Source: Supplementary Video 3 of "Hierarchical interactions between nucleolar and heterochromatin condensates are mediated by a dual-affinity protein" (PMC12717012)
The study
The authors use live imaging, genetics and simulations in Drosophila melanogaster to ask how two large nuclear condensates, the nucleolus (site of ribosome synthesis) and pericentromeric heterochromatin (repeat-rich, silenced chromatin), become organised relative to each other during embryo development.

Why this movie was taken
It is one of a series covering successive nuclear cycles (13 to 17) in living embryos that carry the fluorescent transgenes; no perturbation is described for it. This one covers cycle 14, whose interphase lasts about 90 min. Green is RFP-Fibrillarin, a nucleolar protein; magenta is GFP-HP1a, a heterochromatin protein (display colours do not match the tag names). Single panel, maximum intensity z projections, Airyscan confocal. The printed clock runs from 0 to 60 min, apparently about 1 min per distinct frame; in the matching figure, time is counted from mitotic exit, so 0 min is probably that point. Scale bar 5 µm.

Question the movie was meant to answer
How are the HP1a and Fibrillarin signals distributed within each nucleus during cycle 14, and do their shape, number and relative position change with time?

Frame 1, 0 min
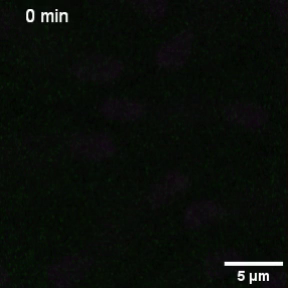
The embryo is a syncytial blastoderm, a single layer of nuclei sharing one cytoplasm, which in cycle 14 has its first long interphase and is normally partitioned into cells while zygotic transcription rises sharply. Each nucleus must rebuild two condensates after mitosis. HP1a binds histone H3 methylated at lysine 9 and gathers the repeats around centromeres into heterochromatin. Fibrillarin, which methylates ribosomal RNA, marks nucleoli that form around ribosomal DNA. In flies those gene arrays lie within the pericentromeric heterochromatin of the X and Y, so the silenced and highly transcribed domains are tethered along the same chromosomes yet normally stay separate. The movie asks how they take up their positions as both assemble.

At this moment neither condensate has formed. HP1a is only weakly enriched in faint, elongated patches about 3–4 µm long, which are probably the newly separated chromatin masses or reforming nuclei, without distinct foci. Fibrillarin is spread as a weak, grainy background with no nucleolar body, as expected if mitosis dispersed it and ribosomal RNA synthesis has not restarted. This fits mitotic exit, although the signal is so close to noise that very small clusters could be missed.

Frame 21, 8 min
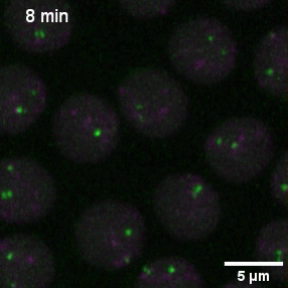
The nuclei have re-formed and are rebuilding their two condensates in sequence. The faint HP1a patches round up within a minute, supporting late chromatin masses or new nuclei, then swell from about 3 to nearly 6 µm, most of it by 4 min, as chromatin decondenses and import presumably resumes. Fibrillarin follows, filling the nuclei diffusely by 2–4 min, while the surrounding cytoplasm dims hardly at all by then, so its loss of Fibrillarin is too small or too close to noise to see.

HP1a gathers first, into several small, weak foci by about 4 min, probably separate pericentromeric repeat blocks not yet merged. Fibrillarin stays diffuse until about 5 min, then condenses almost synchronously across nuclei by 7 min and brightens by 8 min, usually into one to three compact spots. Such timing suggests a nucleation step: in other work on fly embryos, ribosomal RNA transcription seeds nucleoli at rDNA, which probably explains the few sites, though extra spots could form away from it. Some Fibrillarin spots abut HP1a foci and others lie apart; projection can exaggerate contact, so no fixed arrangement exists yet.

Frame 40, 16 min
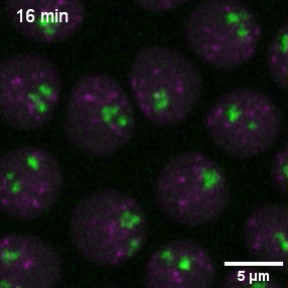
The nucleoli are now growing rapidly, mostly on the sites they nucleated earlier, while heterochromatin builds up more slowly. Fibrillarin spots of well under 1 µm enlarge to clusters up to nearly 2 µm across, as the diffuse Fibrillarin in the nucleoplasm thins, suggesting that this pool feeds them. Ribosomal RNA synthesis, probably rising, would supply the scaffold. A few sites are late: in the central nucleus a second spot appears beside the first only at about 10 min.

Growth includes some coalescence: in one nucleus, a small spot between two larger ones at 10 min appears to join one of them by 12 min. The bodies stay compact, and many are rounded, until about 13 min, then open into knobbly, lobed shapes by 15–16 min, some with dim gaps. They may be incompletely fused smaller bodies, or be stretched as actively transcribed rDNA unfolds.

HP1a foci stay faint until about 12 min, then brighten and multiply by 16 min, probably as more repeats gain HP1a. They remain scattered and unmerged, some bordering nucleoli and others far away, so a settled arrangement is still absent.

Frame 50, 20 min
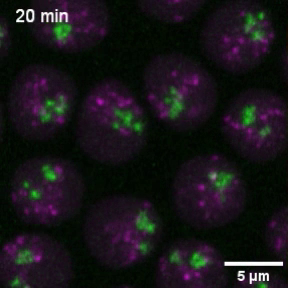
Heterochromatin is now catching up, with HP1a accumulating on repeats much faster than before. Its foci brighten and multiply from about 18 min, and by 20 min many nuclei hold a dozen or more, some in short chains. Probably more H3K9 methylation and HP1a self-association are compacting separate blocks that have yet to merge. Most foci share one side of the nucleus with the nucleoli, leaving the other side nearly empty. This fits the Rabl arrangement of fly embryos, in which centromeres cluster at one pole, seen obliquely here.

Nucleoli spread into more open, lobed clusters rather than rounding up. In one nucleus a separate body becomes linked to its neighbours by 18 min; in another, two small bodies seem to touch at 18–19 min, then part, suggesting that tethering to chromatin limits fusion, unless projection only made them overlap. HP1a foci strengthen beside several nucleoli, and a few overlap Fibrillarin, perhaps as rDNA-flanking heterochromatin. Other foci remain distant, so nucleoli are only partly bordered.

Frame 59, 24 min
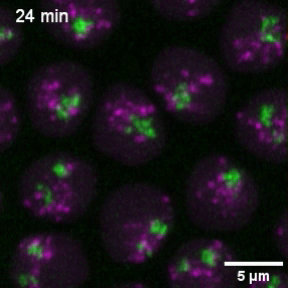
The heterochromatin is consolidating and gathering at the nucleoli: HP1a foci brighten and coarsen, and neighbours form short arcs. The share of the nucleolar outline with HP1a alongside, seen in projection, at least doubles from 20 to 24 min, to roughly a third. In the central nucleus, foci beside the nucleolus strengthen into a chunky row by 23–24 min. Continued HP1a recruitment, with some blocks clustering or merging, probably drives this, but projection cannot separate fusion from close packing, and many foci remain distinct.

The nucleoli reshape rather than clearly grow. In the nucleus left of and below the central one, the two small Fibrillarin bodies that touched and parted earlier link again by 22–23 min and come apart once more at 24 min, with an HP1a focus close by. Elsewhere several open clusters tighten into more compact bodies, although others remain lobed. Condensate cohesion pulling against rDNA and chromatin tethers could explain both outcomes.

HP1a foci persist at several nucleolar edges as the bodies shift, which favours real attachment over chance overlap. Other foci stay apart, and no complete shell is established. Both condensates still share the same nuclear side, consistent with the Rabl arrangement.

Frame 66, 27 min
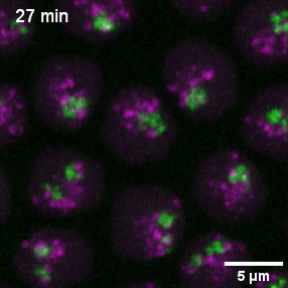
The heterochromatin keeps coarsening while the nucleoli largely hold their number. In the nucleus left of and below the central one, a row of HP1a foci draws into a nearly continuous bar by 27 min. In the next nucleus toward the lower edge, hazy HP1a signal resolves into bright foci around the smaller nucleolus. Continued HP1a recruitment and local self-association probably bring neighbouring repeat blocks together, although rotation in projection could align some of them.

Fibrillarin bodies coalesce only locally. In the central nucleus, a small outlying body becomes continuous with the main nucleolus by about 26 min, leaving a broad, lobed cluster. Several nuclei still keep two nucleoli apart, as expected if rDNA tethers limit fusion.

Specific HP1a foci stay beside the same nucleoli as these reshape, strengthening the case for attachment. In one nucleus, Fibrillarin looks ring-like around a weak HP1a patch at 26 min, with dim gaps remaining at 27 min; this could be enclosed chromatin or overlap in depth. HP1a still borders nucleoli only partly.

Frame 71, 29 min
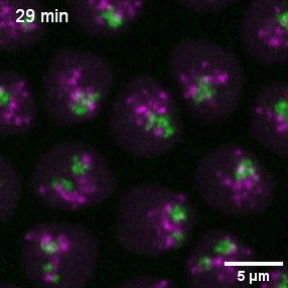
The two condensates are now rearranging more than growing, and their contacts prove more durable than their shapes. In the central nucleus, the chunky HP1a row beside the nucleolus loosens into separate foci by 29 min, so at least part of it was close packing, seen in projection, rather than fusion. The nucleolus there also opens into a dimmer strand and brighter lobes, yet one HP1a focus stays lodged in a notch between them. That focus can be followed back to about 18 min, always within about 0.7 µm of the nucleolar edge while the body beside it changed shape. This is what attached chromatin, rather than a passing neighbour, would do.

In the nucleus left of and below it, the HP1a bar persists and tilts to run alongside the lower nucleolus, while the upper nucleolus keeps its own HP1a focus. In the nucleus nearest the lower left, a lobed Fibrillarin body resolves into two smaller bodies by about 28 min, with HP1a beside and between them. Chromatin tethers may be pulling it apart, although rotation could reveal an existing gap. Nucleolar merging is therefore incomplete, and HP1a still forms only partial borders.

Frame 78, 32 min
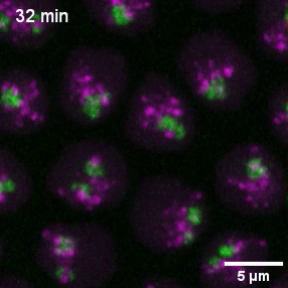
The nucleoli are drawing together while heterochromatin keeps regrouping around them, so the loosening of the central nucleolus at 29 min was temporary. Its dim Fibrillarin strand has merged into the main mass by about 31 min, leaving two joined lobes at 32 min. The HP1a focus in the notch between them stays put throughout. Condensate cohesion probably pulls the strand in, while tethered chromatin at the notch may keep the body from rounding; a turn of the nucleus could also hide the strand.

HP1a is rearranging as well. In the nucleus at upper left, the outlying foci and those at the nucleolus now form a nearly continuous group. In the nucleus left of and below the central one, the HP1a bar has shortened into chunky foci, one overlying the lower nucleolus.

At lower left, HP1a foci flank the upper nucleolus on several sides, and the two small nucleoli remain apart with HP1a between them. Contact is becoming more extensive in places, but the borders are still patchy and many foci lie elsewhere.

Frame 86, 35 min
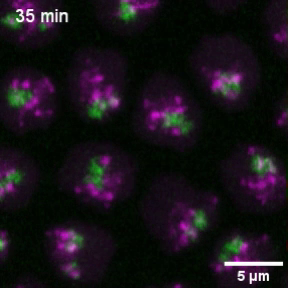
Nucleoli are now joining over longer distances, and their attached heterochromatin moves with them. In the nucleus left of and below the central one, two Fibrillarin bodies about 2 µm apart become linked within a minute, by 33 min, and form one elongated body by 34–35 min. Its upper HP1a focus slides from on top to beside it, while the larger HP1a group caps the other end. Two bodies at the lower right also become continuous, and in the nucleus below the centre two long-separate nucleoli first touch at 35 min. Chromatin motion probably brings rDNA sites together and condensate cohesion then fuses them, with tethered heterochromatin perhaps preventing rounding; alignment in projection remains possible until the links prove lasting.

In the nucleus at upper right, scattered HP1a foci draw in and flank the nucleolus on several sides by 35 min, through gathering, rotation or both. At lower left, HP1a shifts mostly to one side of the upper nucleolus, which stays apart from the lower one; the two small bodies there rejoin as an open curve around HP1a. The central notch focus persists. Contact is closer in some nuclei, but partial and variable.

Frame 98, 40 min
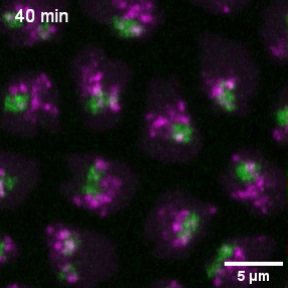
Several nucleoli are now merging or compacting while keeping selected heterochromatin contacts. In the nucleus below the central one, the two nucleoli that had stayed apart since 8 min link at 35–36 min and form one elongated body by 39 min, with HP1a along one side. In the central nucleus, the two-lobed Fibrillarin body shortens into a rounder mass by 39–40 min, so its notch was not a permanent barrier to rounding. The HP1a focus from that notch now overlies the nucleolus, while most of the HP1a row is left to one side. Condensate cohesion probably draws the bodies together, with only some repeats, perhaps those flanking rDNA, tightly attached.

In the nucleus left of and below the central one, the joined nucleolus stays elongated and HP1a still caps both ends, supporting a real link. At lower left, two nucleoli remain separate. At upper right, HP1a shifts from several sides to mostly one end, so that flanking reflected a passing orientation or arrangement.

The nuclei also narrow in projection, from about 32 µm² at 30–32 min to 27 µm² by 38 min, and some outlines become tapered or notched. This probably reflects nuclear elongation and envelope folding during cellularization, which could crowd the attached domains.

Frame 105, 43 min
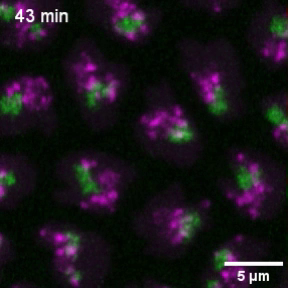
The two condensates are still turning and deforming around each other, and neither fusion nor rounding has proved final. In the central nucleus, the nucleolus stays compact until about 42 min, then flattens sideways by 43 min, while the same HP1a focus remains on it and neighbouring heterochromatin closes in. Probably a few attached repeats stay put as chromatin motion or nuclear reshaping pulls on a soft body.

At the lower right, the Fibrillarin bodies that looked joined part at 41 min, nearly meet again at 42 min and are separate by 43 min, so that link was either reversible or only alignment in depth. The elongated nucleolus left of and below the centre stays whole, with HP1a still at both ends, which favours true fusion there.

In the upper-right nucleus, overlap resolves into HP1a beside Fibrillarin by 41 min, suggesting neighbouring rather than mixed domains. In the top nucleus, HP1a goes from one-sided to nearly encircling the nucleolus by 43 min. Only the small upper nucleolus at lower left, at about 25 min, has been bordered as widely, and rotation could contribute in both.

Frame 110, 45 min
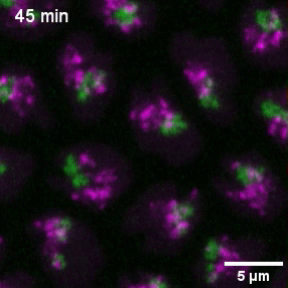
The contacts between the condensates are being remodelled at the scale of single foci, while their overall arrangement holds. In the central nucleus, the HP1a focus that lay over the nucleolus shifts to its edge at 44 min, as the Fibrillarin body becomes angular, then overlaps it again by 45 min as the body becomes rounder. This probably reflects an attached repeat swinging with a deformable nucleolus, or the pair turning in projection.

In the nucleus left of and below it, the elongated nucleolus narrows at a waist by 45 min, and its upper HP1a cap slides off to one side, leaving a small gap. That contact was therefore looser than the end-to-end capping suggested, and the fused body may still be strained between tethers, although its lobes remain connected.

At upper left, the Fibrillarin arms open into a loop-like body bordered by HP1a on both sides. At lower left, the two nucleoli stay apart, each with its own HP1a, so borders remain partial and nucleolar number varies.

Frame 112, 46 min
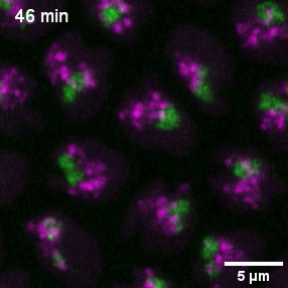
The nucleoli and heterochromatin are sorting side by side within a minute, with contacts kept at particular edges. In the central nucleus, Fibrillarin gathers into a rounder mass and an HP1a focus sits at its inner border instead of on top, so the two look adjacent rather than mixed. This is probably the long-lived focus, although other HP1a now crowds within 0.5 µm of it and could be taken for it. In the nucleus below it, overlapping signals likewise resolve into HP1a on one side and Fibrillarin on the other. Condensate cohesion with a few chromatin attachments could do this, although nuclear rotation would give the same view.

In the nucleus left of and below the centre, the waist thickens and the upper HP1a group comes back close to the nucleolar end, so the gap at 45 min was temporary and that contact may be a flexible tether. In the top nucleus, a compact, rounded nucleolus keeps HP1a around much of its edge. At lower left, by contrast, the smaller nucleolus stretches out with HP1a at its tip, suggesting a pull by attached chromatin, or a tilt.

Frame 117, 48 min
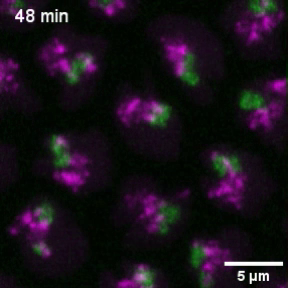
The nucleoli are pulling into rounder or straighter shapes, yet remain attached to heterochromatin at restricted points. In the right-hand nucleus, the broad Fibrillarin body tapers toward HP1a at 47 min, then gathers into a compact mass by 48 min, touching HP1a mainly at one corner. Condensate cohesion working against a local rDNA tether could produce this, though rotation could narrow the apparent contact. In the upper-right nucleus, Fibrillarin bends into a hook and straightens within two minutes while its other end stays beside HP1a, as expected for a soft body anchored along one side.

In the nucleus below the right-hand one, an HP1a strand crosses between two Fibrillarin lobes and joins the main heterochromatin, perhaps marking repeats that flank rDNA. The central HP1a signal again overlaps the nucleolus, so the adjacency at 46 min was only one view of a moving contact. At lower left, the smaller nucleolus shortens again, so its stretching was temporary. Meanwhile, several HP1a groups look more continuous, consistent with heterochromatin blocks clustering.

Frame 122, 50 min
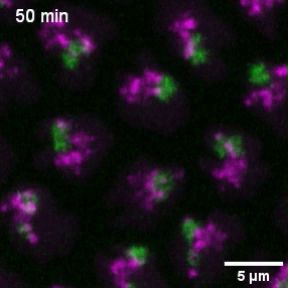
The two condensates keep demixing and overlapping by turns around the same anchor points, while nucleolar number holds. In the central nucleus, the mixed signal resolves by 49 min into a compact nucleolus beside HP1a. It stays that way at 50 min, with HP1a touching mainly at two places along one face, as expected if a few attached repeats hold together two otherwise immiscible bodies. The nucleus at the bottom edge makes a similar shift from overlap to neighbours.

The nucleus below the central one does the reverse: side-by-side signals at 49 min become an HP1a arc overlying a dimmer nucleolus by 50 min. Opposite changes in neighbouring nuclei favour turning of linked pairs over a shared step of mixing or wrapping, though local chromatin motion could contribute.

In the nucleus below the right-hand one, the HP1a strand again crosses between the Fibrillarin lobes, supporting a lasting attachment. Left of and below the centre, the fused nucleolus straightens and its waist fades, so it shows no sign of splitting.

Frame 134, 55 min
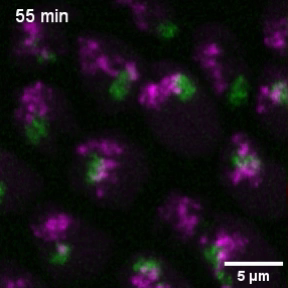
The nuclei are now being carried along and apparently tilted as the tissue moves, which shows the condensate polarity from the side. They drift together at about 1 µm per minute until 52 min, pause, then reverse and speed up to about 2.5 µm per minute by 55 min, with uneven spacing. The reversal means that not all of this movement is one steady morphogenetic flow. The central nucleus shows a longer, oval outline of about 8 µm, with both condensates at one end and the rest nearly empty. This supports the Rabl arrangement; elongation during cellularization and early morphogenetic movement probably contribute.

From this view, the central nucleolus overlaps HP1a at 52 min, then settles beside it as a compact body attached along one face. Left of and below it, HP1a now arches over one end and along the inner side of the nucleolus. In the upper-right nucleus, however, touching condensates separate by about 0.5 µm at 55 min, so even a durable-looking contact can open or was partly projected.

At lower left, the two nucleoli become one visible body by 54 min, probably by joining. In the nucleus below the centre, Fibrillarin shrinks at 54 min and is lost at 55, more likely by leaving the imaged depth than by disassembly, since neighbours keep theirs.

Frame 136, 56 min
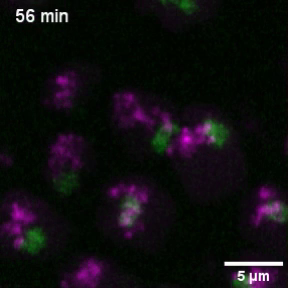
The tissue is now moving as a sheet, carrying each nucleus with its condensates largely intact. The nuclei travel together by roughly 5 µm within this minute, faster than before, which fits the onset of gastrulation, although whole-embryo movement is possible. Spacing changes slightly: the central nucleus and its upper-left neighbour come closer, so one's nucleolus lies almost against the other's heterochromatin without their sharing a nucleus.

Within nuclei, the link holds. In the central nucleus, HP1a still meets the compact nucleolus along one face, and in its neighbour HP1a keeps its hold on the same nucleolar corner. This persistence during transport favours attachment over chance proximity. Left of and below the centre, HP1a now overlaps much of the nucleolus, most simply through a turn of the pair.

The upper-right nucleus and the one below the centre disappear where the shared motion should have taken them, so they have probably left the imaged depth, which supports that reading of the Fibrillarin lost at 55 min.

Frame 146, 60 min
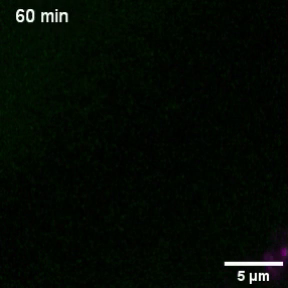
The tissue movement now carries the nuclei out of view, but their condensates stay linked for as long as they can be followed. From 57 to 59 min the large oval nucleus travels several micrometres with its compact nucleolus held against the same end of an HP1a band, both confined to one side, as the Rabl arrangement predicts. The neighbour that lay almost against it is only a faint outline at 57 min, still alongside, so it probably sank out of the imaged depth rather than moved away. In the nucleus below and to its left, HP1a remains around and over the nucleolus.

A nucleus that comes fully into view at the top at 57 min has clustered HP1a on one side and two Fibrillarin bodies on the other, showing that nucleolar number still varies. Its signal fades by 58 min and is barely a trace by 59, most simply by leaving the imaged depth.

The nearly empty field at 60 min therefore reports movement, probably gastrulation or a shift of the embryo, rather than mitotic disassembly. The last readable nuclei show polarised, partly bordered nucleoli, without a complete HP1a shell.

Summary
Each blastoderm nucleus rebuilds two condensates after mitosis: HP1a gathers repeats into heterochromatin, and Fibrillarin marks nucleoli, which in other work form on rDNA embedded in that heterochromatin. At 0 min neither is visible. Nuclei swell by about 4 min as faint HP1a foci appear; Fibrillarin fills the nuclei, then condenses into one to three spots at 6–8 min. Nucleoli grow and open into lobed bodies by 16 min as the nucleoplasmic pool thins. HP1a strengthens mainly from 16 to 24 min, as about a dozen foci per nucleus that collect beside the nucleoli and later cluster into arcs and larger masses (40–48 min). Nucleoli join, stretch and compact, probably because condensate cohesion works against chromatin tethers; in two tracked nuclei, pairs that began apart join at 33–36 min and stay joined while they can be followed. Certain HP1a contacts outlast these shape changes, favouring attachment. Both condensates mostly share one side of the nucleus, consistent with the Rabl arrangement, in which pericentromeric heterochromatin lies apically (PMC8116211). Nuclei narrow in projection at 32–38 min, probably during cellularization. From about 49 min they drift one way, then reverse after 52 min and accelerate, and by 60 min almost all have left view. That emptiness is not evidence of disassembly.

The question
Partly answered. HP1a changes from faint foci (4–12 min) to many bright foci (20–24 min) and then to fewer, coarser, more continuous groups (40–48 min). Fibrillarin goes from diffuse to compact spots (5–8 min), then to lobed or rounder bodies, with one or two in most nuclei; six well-followed nuclei average about 1.5 until 30 min and one at 36–48 min. The signals begin with no consistent arrangement and become neighbours: HP1a lies beside almost none of the nucleolar outline at 16 min, about a third by 24 min, up to about half around 35 min, and nearer a third again by 50 min. Borders become extensive in a few nuclei (about 25 and 43–46 min); no complete shell is established. Projection cannot separate contact or mixing from overlap in depth, or rearrangement from rotation. The last third of the roughly 90-min interphase is not covered, and few nuclei remain readable after 56 min.

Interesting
1. Fibrillarin condenses almost synchronously at 6–8 min, after diffusely filling the nuclei. This could reflect a concentration threshold or the start of rRNA transcription. In the companion cycle-13 movie it also condenses at about 7–8 min, which hints at a delay set by mitotic exit rather than something particular to cycle 14. The timing is clear, the cause is not. Measuring nuclear Fibrillarin alongside nascent rRNA, and inhibiting RNA polymerase I, would help separate them.

2. Nucleolar number differs among nuclei that presumably share a genotype; two links last from 33 and 35 min, while others open again (at 24 min, and at 41–43 min). Tethered rDNA may make fusion a matter of chance. I am fairly sure of the variation, less of reversible fusion. Tagging rDNA and tracking it in three dimensions, with one array deleted, would test this.

3. A single HP1a focus follows the central nucleolus from about 18 min until at least 43 min, moving between edge, notch and surface; after that, neighbouring HP1a crowds it. It could be rDNA-flanking repeats acting as a flexible anchor. Persistence is likely, but its identity is a guess. Live labelling of candidate satellites in unprojected volumes, then deleting or displacing them, would test it.

